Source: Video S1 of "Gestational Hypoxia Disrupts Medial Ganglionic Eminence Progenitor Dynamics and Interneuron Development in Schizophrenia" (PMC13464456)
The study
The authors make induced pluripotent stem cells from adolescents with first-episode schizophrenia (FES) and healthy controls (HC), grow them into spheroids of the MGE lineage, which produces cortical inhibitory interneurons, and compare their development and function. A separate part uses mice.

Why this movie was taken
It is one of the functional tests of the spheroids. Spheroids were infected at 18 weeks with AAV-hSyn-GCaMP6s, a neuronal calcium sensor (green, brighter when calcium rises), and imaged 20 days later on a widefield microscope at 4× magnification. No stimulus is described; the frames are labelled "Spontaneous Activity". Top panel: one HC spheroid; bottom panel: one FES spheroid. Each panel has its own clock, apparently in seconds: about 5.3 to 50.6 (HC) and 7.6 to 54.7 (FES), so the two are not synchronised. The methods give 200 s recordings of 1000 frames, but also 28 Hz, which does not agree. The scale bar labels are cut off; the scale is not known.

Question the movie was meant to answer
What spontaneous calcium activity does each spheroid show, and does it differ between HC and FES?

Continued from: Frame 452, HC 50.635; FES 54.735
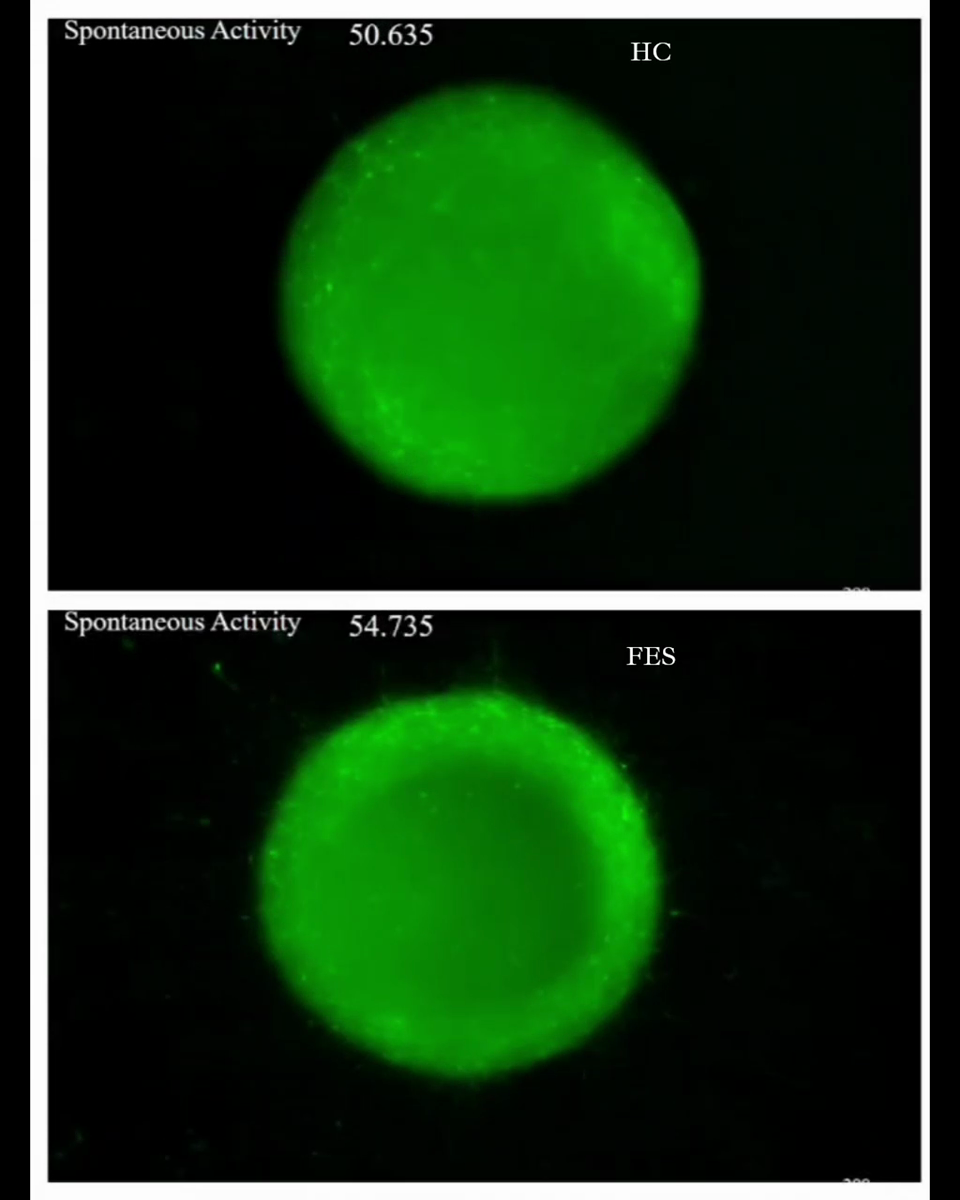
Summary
Each spheroid is human MGE-lineage tissue whose neurons carry GCaMP6s. Firing lets calcium in through voltage-gated channels; pumps, exchangers and stores then remove it. The HC neurons show fourteen fast-rising and slower-fading shared calcium rises, probably network bursts, from about 6.3 to 47.8 s on the HC clock. They come every 3.2 s on average, with gaps of 2.7 to 4.2 s. The whole margin takes part, gaining roughly 7-27% each time, while the centre gains only about a third as much. Each rise holds for up to about a second and clears over roughly 1.5-2 s, with little change late on. The next burst often starts before the signal has stopped falling. Resolved cells brighten and dim with the diffuse glow around them. The FES neurons show no shared rise between 7.585 and 54.735 s: no part of the rim or interior brightens by even 1% within a second. They show only a slow dimming of about 2% in the rim and 6% in the interior, probably bleaching or image processing.

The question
The movie answers partly. These two spheroids clearly differ: the HC tissue shows rhythmic, shared calcium rises, while the FES tissue shows none. Compare HC high at 10.660, 26.855 and 33.005 with low at 23.165 and 50.635, against steady FES at 13.325, 30.955, 36.900 and 54.735. The panels were recorded separately, so FES steadiness cannot exclude an HC lamp artefact; but parts of the HC margin no brighter than its centre gain almost three times as much, which a lamp could not do. The HC outline does not change size while its total light rises, so focus or movement is not the cause either. Weak or unsynchronised FES firing, or a sensor near saturation, could be missed, especially in a compressed movie. One spheroid per group cannot show a general HC-FES difference.

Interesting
1. HC gaps vary by only about 12% (coefficient of variation), and none is shorter than 2.7 s. In simulated cortical networks, strong excitability gives nearly periodic bursting and weak excitability gives irregular bursting [PMC3795681]. A refractory recovery, by synaptic refilling or potassium-channel closing, followed by quick ignition would fit; so would a noisy pacemaker. After a longer gap the signal starts lower and rises further, while the peak changes little, so bursts look stereotyped and no fixed low calcium level seems to trigger them. Confidence: high for the pattern, low for mechanism. Test with longer recordings, potassium-channel blockers and tetrodotoxin.

2. All sides of the HC margin reach half of their rise within one 0.2 s clock step, without a travelling front, and the centre responds less. Fast synaptic or electrical coupling may join neurons in an outer shell. In other human stem-cell-derived networks, synchronous events survived GABA-A block but became rarer, or stopped, with a gap-junction blocker [PMC5845705]. Confidence: high for synchrony, low for the shell, because widefield light scatters. Test with fast light-sheet imaging, and GABA-A, glutamate-receptor or gap-junction blockers.

3. The FES spheroid has a bright rim, a dim interior and fine outlying processes; few are evident beyond the HC spheroid. This could reflect different neuronal placement, neurite outgrowth, viral access or focus. Confidence: low for any group difference. Test by sectioning and staining for neurons, dead cells and sensor across several donors; ionomycin would test whether the sensor can still respond.

